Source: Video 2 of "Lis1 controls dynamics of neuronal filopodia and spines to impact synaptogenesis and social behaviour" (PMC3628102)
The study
The authors ask what the protein Lis1 does in the thin, actin-rich protrusions (filopodia and spines) of mouse neurons, and whether the RhoA/Rho kinase (ROCK) pathway is involved.

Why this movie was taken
Video 2 shows a living Lis1+/- (one gene copy) hippocampal neuron after 2 days in culture, filmed before and after 1 h with two ROCK inhibitors (10 µM Y-27632 and 10 µM HA1077). Whether this file is the untreated part, the treated part or both is not known. The white signal is expected to be myristoyl-Venus, a membrane-targeted fluorescent protein that makes filopodia visible. There is one panel. The methods give spinning-disc confocal imaging, 63X, every 2 min for 20 min (11 images); the file has more frames than that, so time per frame is unknown. No clock or scale bar is shown.

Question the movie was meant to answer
Do the filopodia along this dendrite change in length, position or number over time, and if so, which ones?

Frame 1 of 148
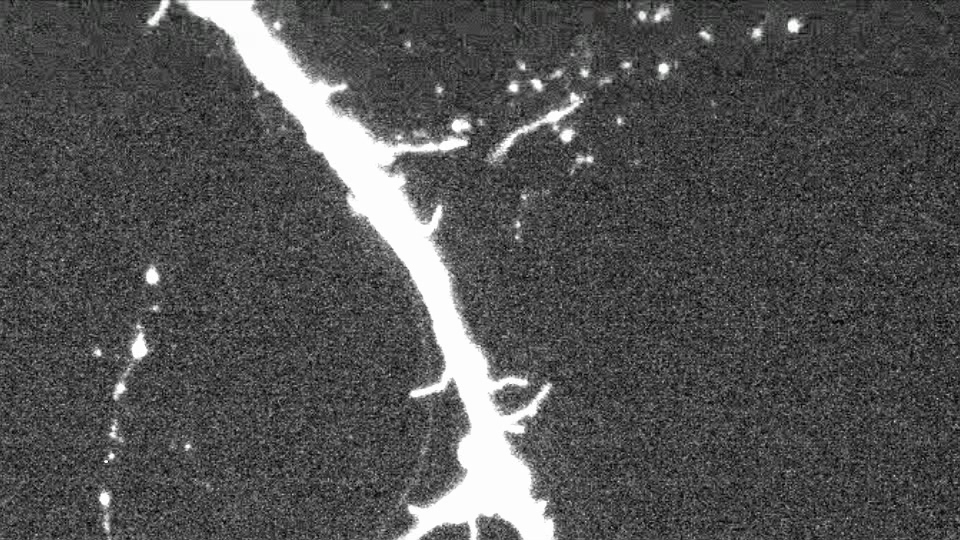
A young hippocampal neuron in culture holds a thick neurite, probably a dendrite, studded with a few filopodia. The label, presumably myristoyl-Venus, coats the plasma membrane, so it reports where these protrusions are but not the actin inside them. From other work, dendritic filopodia are not simple bundles of parallel filaments: they contain Arp2/3-branched actin, filaments of mixed polarity and myosin II. Assembly at the tip pushes the membrane out while myosin-driven rearward flow pulls it back, so length reflects the balance (PMC9998662). RhoA acts through ROCK to raise myosin II contractility and, via LIM kinase, to restrain cofilin, which severs filaments. Lis1, best known as a dynein regulator, also influences this pathway; reduced Lis1 has been linked to excess RhoA activity. If that excess restrains filopodia here, ROCK inhibition should restore their length or motility.

At this moment the filopodia are sparse and unevenly placed. One long protrusion extends from the upper shaft, with a short pointed one above it and a short hooked one further along. Another emerges where the shaft leaves the field, and several cluster just before the shaft widens and branches. The separate thin segment beyond the long filopodium and the beaded process alongside may belong to other neurites. A single frame cannot show which filopodia are growing, retracting or stable, nor whether inhibitor is present.

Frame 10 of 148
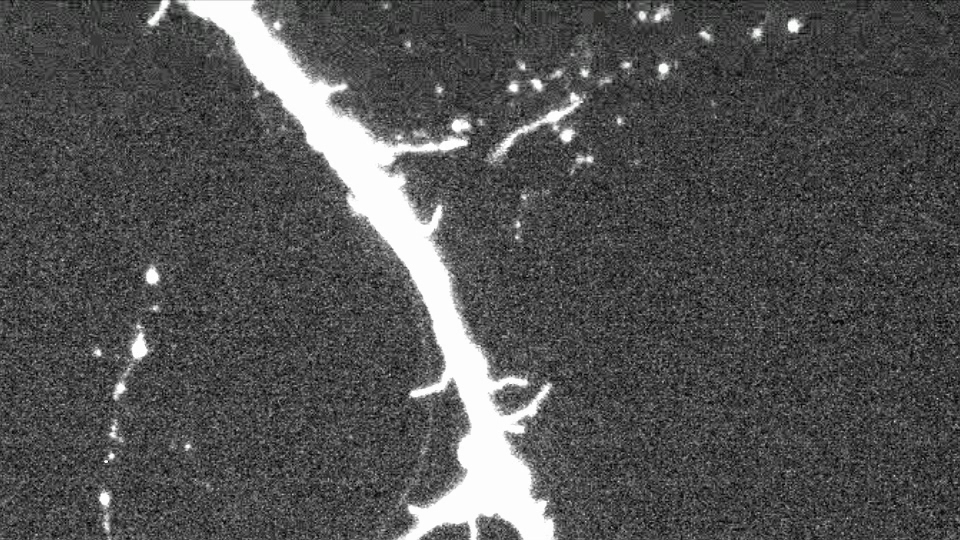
The filopodia show no change over this interval: the long protrusion on the upper shaft, the short hooked one and the cluster before the branch point all keep their length, angle and tip position, and none appears or disappears. This is not evidence that they are stable. Even the background grain looks the same, so these frames probably repeat a single recorded image; if 11 images taken every 2 min were spread over 148 frames, each would be held for about 13.

A living filopodium, even one whose actin assembly and rearward flow are balanced, would usually show slight tip or sideways movement between exposures taken 2 min apart. The stillness therefore says nothing yet about whether excess RhoA/ROCK activity is stiffening these protrusions or whether inhibitor is present. The first real comparison will come when the image changes.

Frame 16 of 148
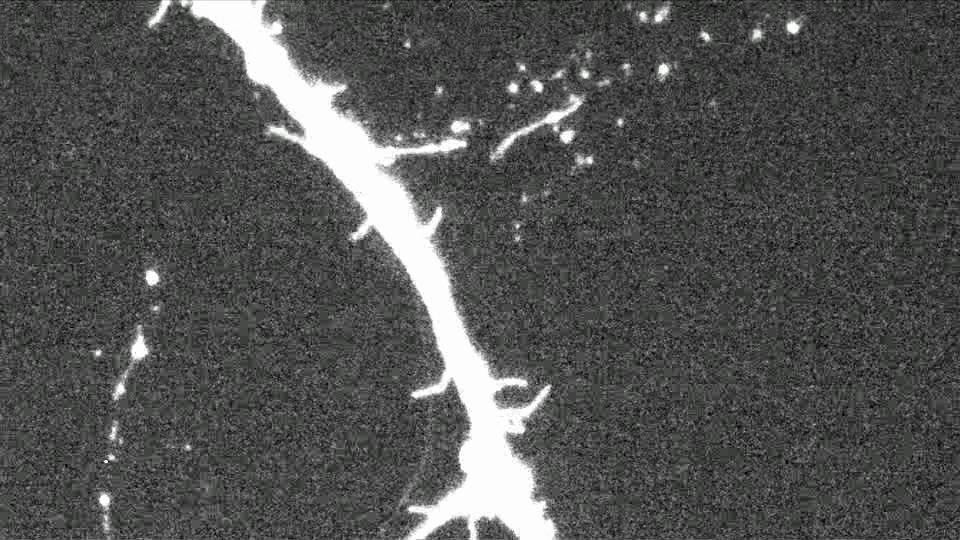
The dendrite's upper shaft now carries two filopodia that the previous image lacked, both on the side facing away from the long protrusion. One, a little shorter than the shaft is wide, leaves a formerly smooth edge nearly opposite the long filopodium. A shorter one stands just beyond a low bump that has flattened, so the bump's membrane may have fed it, although the two do not coincide. Small projections just below the long filopodium have meanwhile flattened into the shaft. At the branch, the edge of the broad side arm has drawn back a little, exposing a slender filopodium at its corner. The long and hooked filopodia and most of the cluster near the branch point barely change.

The two new filopodia appear in one step after a held image, which supports the earlier reading of repeated frames. If the step is 2 min, fast actin assembly at the tips could have built them, though either could have swung into focus or peeled off the shaft. Motility is therefore local, with persistent filopodia beside changing ones. One step cannot show whether ROCK is inhibited.

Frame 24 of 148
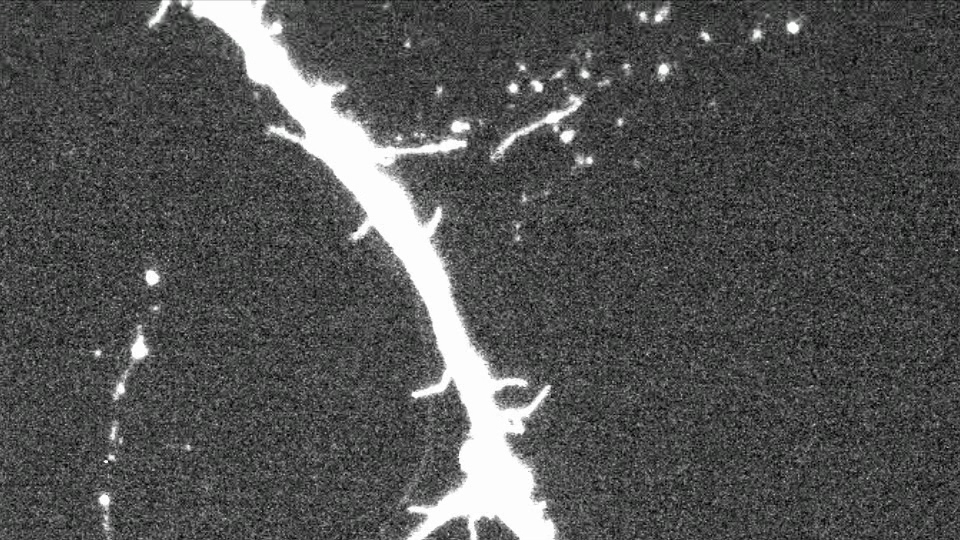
The two filopodia that appeared in the last step, the long filopodium opposite them and the cluster near the branch point all keep their length, angle and tip position, and no protrusion is gained or lost. The second recorded image is most likely still being held, since even the loose membrane spots and the beaded neighbouring process match. The new filopodia therefore count as seen at only one time point, and nothing here shows that they have been stabilised.

Their fate will be informative once the image changes. In other neurons, many young dendritic filopodia last only minutes, retracting when tip assembly slows while rearward actin flow continues. If these two shrink or swing, that would support fast local actin turnover; if they persist unchanged, slow turnover or adhesion to the substrate becomes more likely. Neither outcome alone would reveal whether ROCK is inhibited.

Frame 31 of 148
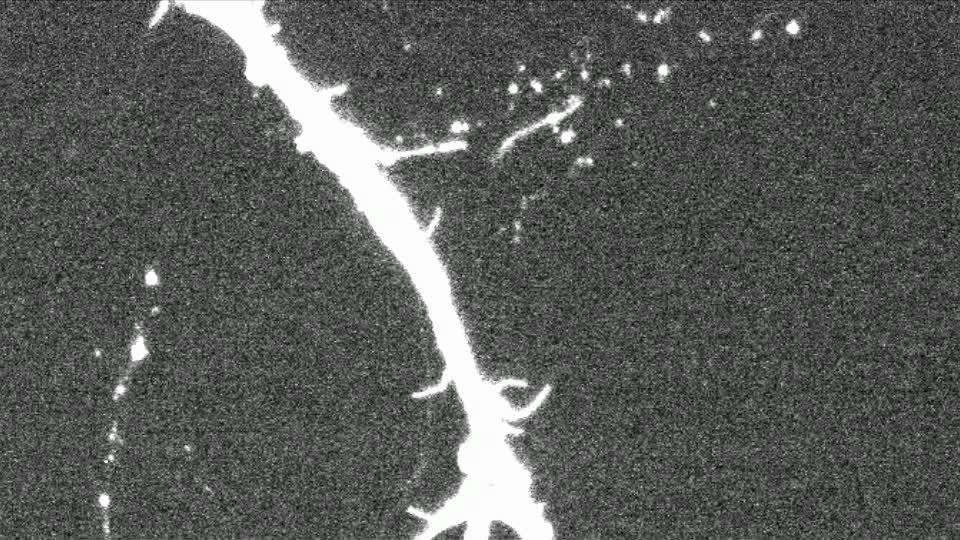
Both filopodia that arose in the last step have been lost: the longer one opposite the long filopodium leaves only a blunt stump on the shaft, and the shorter one leaves a smooth edge. Each was present in just one recorded image, so if images are 2 min apart, each was exposed for less than about 4 min. This favours fast local turnover over adhesion, probably because tip assembly slowed while rearward actin flow and filament disassembly continued. Because myr-Venus marks membrane only, folding against the shaft or a shift out of focus remains possible.

On the opposite side, the short filopodium above the long one, present since the start, stands out more clearly as membrane beside its base draws back; its tip has not advanced. The small protrusions at the base of the branch-point cluster have been remodelled. The long and hooked filopodia and the longer cluster members persist. Neighbouring protrusions on one dendrite thus differ in stability, suggesting local control of actin; this does not reveal whether ROCK is inhibited.

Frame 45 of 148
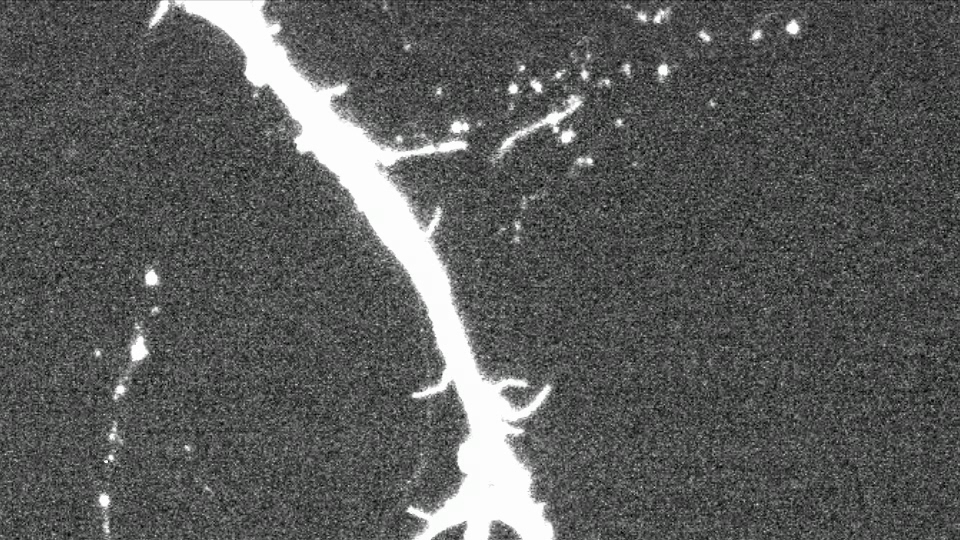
The dendrite's filopodia show no measurable change: the long, hooked and short pointed ones and the branch-point cluster all keep their length and angle, and the blunt stump left by the lost filopodium neither regrows nor flattens. The third recorded image is almost certainly still being held, since the loose membrane spots match too. The short pointed filopodium has now kept its tip through three recorded images, so it belongs with the persistent ones, although its clearer base has been sampled only once.

The hold spans at least 15 frames, so the earlier estimate of about 13 was too short. With even holds, 15 frames fits both earlier changes and gives about ten images in the file, covering roughly 18 min if they are 2 min apart.

The stump is worth following. If a filopodium regrows there, that would suggest a local site where actin nucleators or bundling proteins remain; if it flattens, the actin core has probably disassembled fully. Whether ROCK is inhibited remains unknown.

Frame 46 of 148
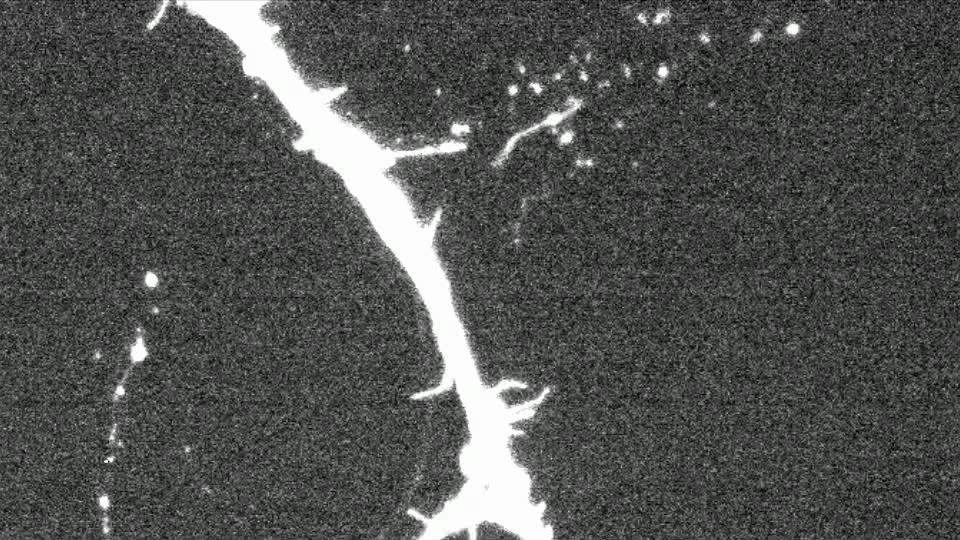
The filopodia that persist are now being remodelled mainly at their bases. The hooked filopodium and the short one above the long filopodium keep their tips almost in place, but both now rise from broad, triangular bases, and the shaft beside the long filopodium has filled out. This looks like membrane spreading between shaft and filopodium, probably driven by branched actin (Arp2/3-type) networks, although myr-Venus cannot show actin and a small focus change could also widen a saturated edge.

The stump of the lost filopodium has pushed out into a small knob, far short of its former length. That weakly favours a lasting actin assembly site. In the branch-point cluster, the curved filopodium has straightened and a shorter one now lies alongside it, either newly grown or split from it.

The image changed exactly as 15-frame holds predicted. Tip length and base shape thus change separately, but ROCK's state remains unresolved.

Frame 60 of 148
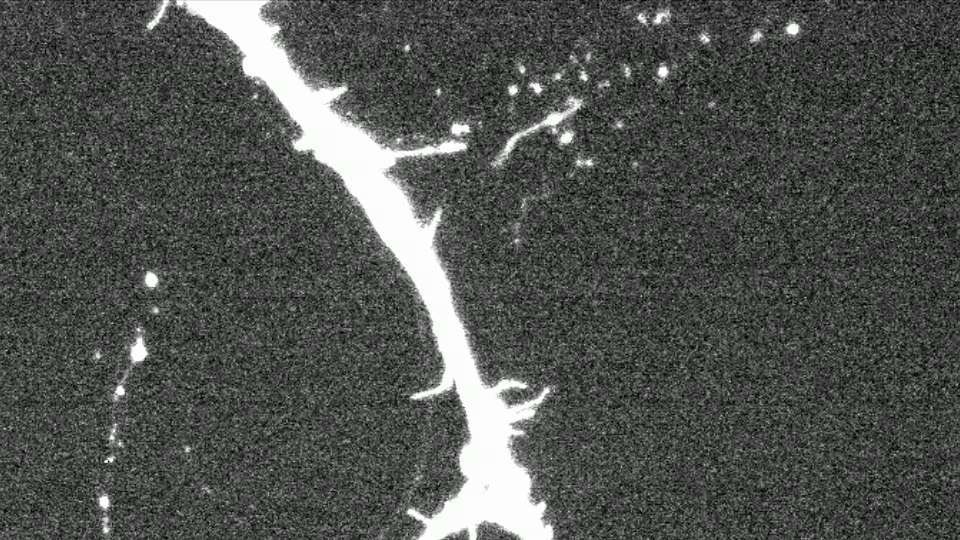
The filopodia show no change here: the long, hooked and short ones keep their broad bases and tip positions, the knob at the former stump neither grows nor shrinks, and the straightened filopodium still has its shorter companion. The fourth recorded image is almost certainly being held, so the broad bases and the knob have been sampled only once and cannot be called stable.

Across the four images so far, about 6 min if they are 2 min apart, the long and hooked filopodia have persisted while two others came and went within one image each.

The next image can test the base widening. If membrane spreading is driven by branched actin, individual bases should advance or collapse independently; if focus was the cause, bases along the shaft should narrow together. ROCK inhibition could favour such spreading by lowering myosin contractility, but untreated neurons also spread this way, so the treatment remains unknown.

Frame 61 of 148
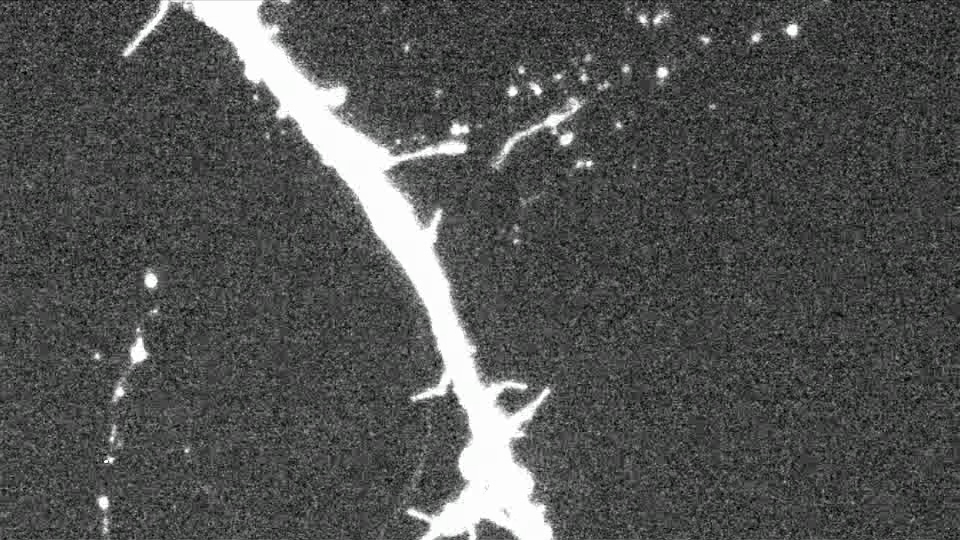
The filopodia now change in different ways along the same dendrite. One at the shaft's far upper end roughly doubles its visible length, so actin assembly at its tip has probably outrun rearward flow, although a tilted filopodium could also have settled into focus. The short filopodium above the long one has become a blunt, thick lobe that still reaches its former tip, so membrane has spread around the bundle rather than the bundle shortening. Branched actin could drive such spreading, but the membrane label cannot show it.

The knob opposite the long filopodium has flattened into the shaft, which weakens my earlier suggestion of a lasting assembly site there. At the branch-point cluster, the short companion has merged with its straight neighbour, probably by zippering or membrane filling the gap.

The long and hooked filopodia barely change, and bases did not narrow together, so local remodelling fits better than a focus shift. Growth and loss within one image step show that these filopodia are not all stiffened, but ROCK's state remains unknown.

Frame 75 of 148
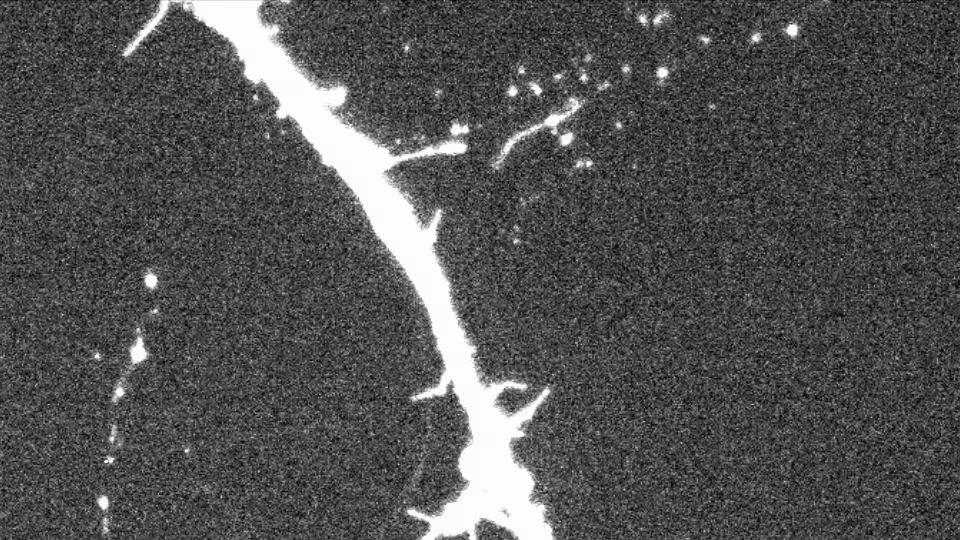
The filopodia do not change over this interval: the lengthened filopodium at the shaft's upper end, the blunt lobe, the long and hooked filopodia and the merged pair near the branch point all keep their outlines. The fifth recorded image is almost certainly still being held, so the recent extension and blunting have each been sampled only once, and the stillness says nothing about actin turnover.

Five images now span about 8 min if they are 2 min apart. Across them, the long and hooked filopodia have kept nearly constant length, while other protrusions on the same shaft arose, lengthened or vanished. The persistent ones could be held by adhesion or by balanced tip assembly and rearward flow; membrane label alone cannot separate these.

The next image can test whether the upper filopodium keeps extending and whether the lobe is absorbed or narrows again around its tip. ROCK's state remains unknown.

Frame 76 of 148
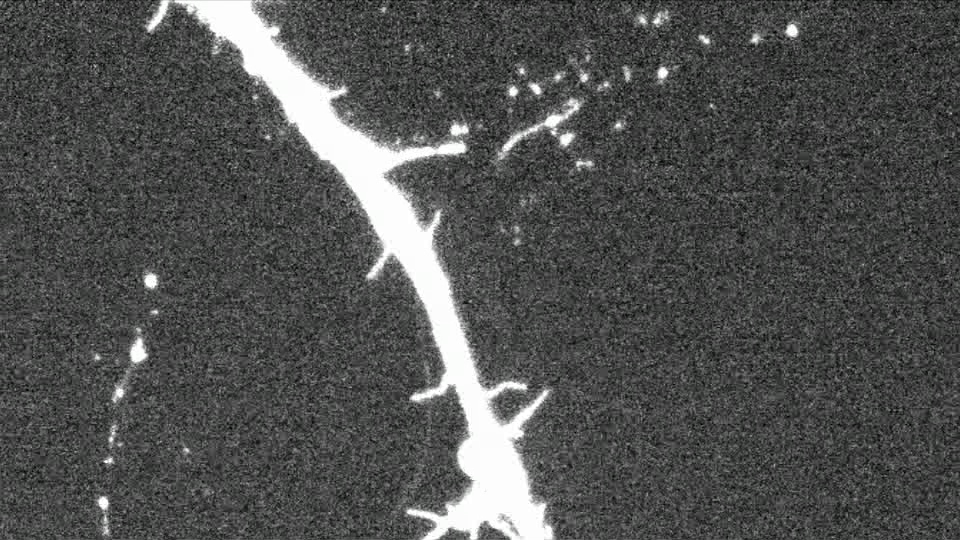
The dendrite again grows one filopodium while withdrawing another. A new one, somewhat shorter than the shaft is wide, rises opposite the hooked filopodium from an edge that was smooth, so a new actin core probably formed and elongated there within one image step. The filopodium at the shaft's upper end loses about half its visible length, reversing its recent extension; rearward flow and disassembly now probably outpace tip assembly. The blunt lobe has thinned back to a short, pointed filopodium with its tip where it was, so its core probably persisted inside the lobe.

At the branch, the broad side arm draws back sharply, leaving its slender filopodium exposed over more than half again its former length while the tip stays put. The filopodium is thus uncovered from its base rather than extended at its tip, as expected if its tip is anchored. Membrane around the hooked filopodium and between the branch-point filopodia has also drawn in, again with tips in place. Several bases narrowing at once makes a focus contribution more plausible than I allowed earlier, although the long filopodium thickens instead. Focus could also hide part of the upper filopodium. ROCK's state remains unknown.

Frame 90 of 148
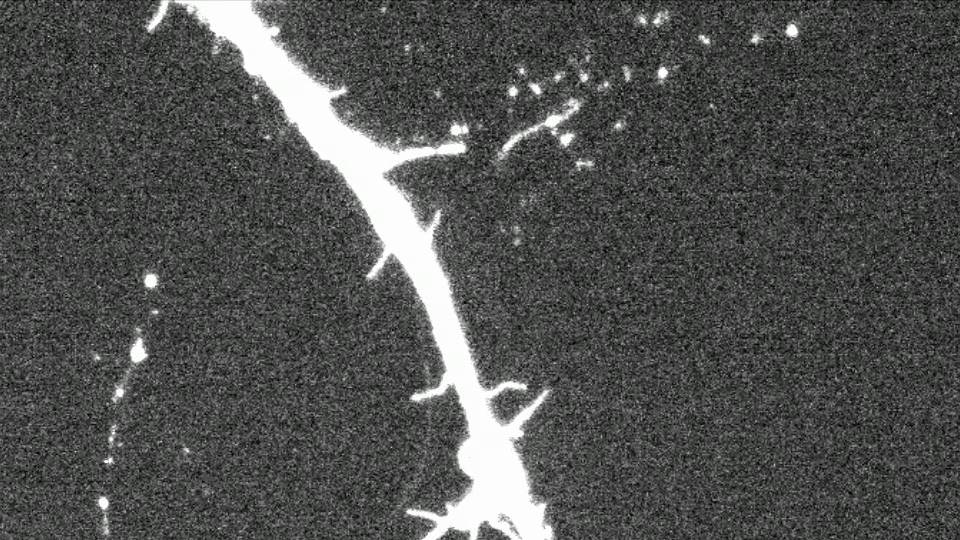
The filopodia show no change over this interval: the new filopodium opposite the hooked one, the shortened one at the shaft's upper end, the re-pointed one above the long filopodium and the branch-point group all keep their lengths and tips. The sixth recorded image is almost certainly being held, so the stillness does not mean that actin assembly and rearward flow have come into balance, and the new filopodium has been sampled only once.

Its fate is the useful test. The two filopodia that arose earlier were gone by the next image; loss of this one too would suggest that most new filopodia here fail to stabilise, whereas survival would show that some new bundles last longer, perhaps through adhesion or sustained tip assembly. Either could occur with or without inhibitor, so ROCK's state remains unknown.

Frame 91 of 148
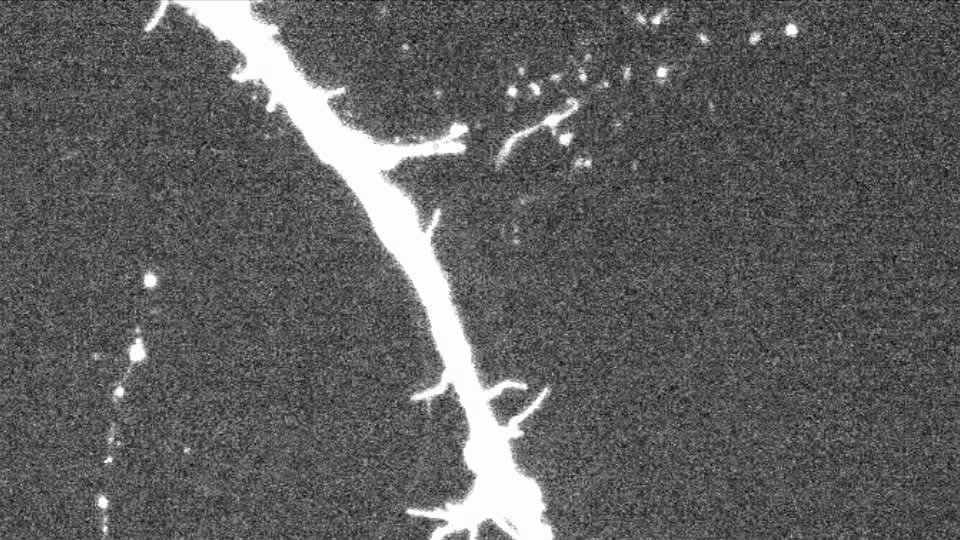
The dendrite withdraws its newest filopodium while growing two others, so turnover continues at separate sites along the shaft. The filopodium opposite the hooked one is gone, leaving a smooth edge. It is the third seen in only one image, which suggests that many new bundles here fail to stabilise, probably because rearward flow and disassembly quickly overtake tip assembly. Two short protrusions now stand higher up, on the side facing away from the long filopodium, where actin has probably pushed the membrane out.

The long filopodium persists but becomes forked: a thin arm joins it to the membrane spot that lay beside its tip, and its inner part thickens. It may have sprouted a side branch, contacted that membrane, or zippered with a faint neighbouring strand; membrane label cannot decide. Its constant length therefore does not mean it is inert.

Gains beside losses argue against a uniform focus shift, though local tilt remains possible. ROCK's state stays unknown.

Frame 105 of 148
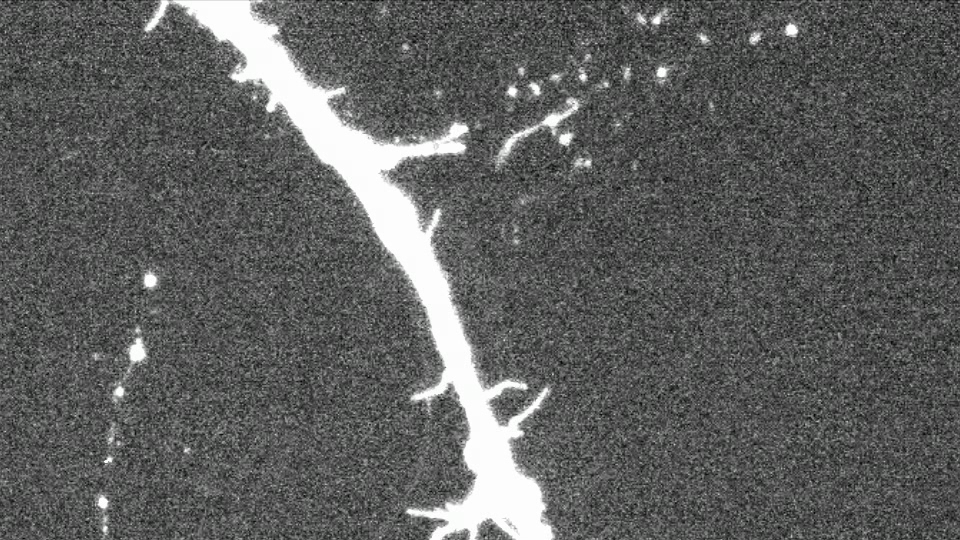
The filopodia do not change over this interval: the forked long filopodium, the two short protrusions on the opposite side of the upper shaft, the hooked filopodium and the branch-point group all keep their outlines. The seventh recorded image is almost certainly still being held, so the fork and the short protrusions have been sampled only once, and the stillness says nothing about actin turnover.

Seven images span about 12 min if they are 2 min apart. Three filopodia have each appeared in just one of them, while the long and hooked ones appear in all seven. Filopodia living less than one image step could be missed entirely, so the true turnover may be higher than these counts.

The next image can test the fork: an arm that lengthens, shortens or swings by itself would favour a side branch with its own actin bundle, whereas an arm that stays tied to the membrane spot would favour contact. ROCK's state remains unknown.

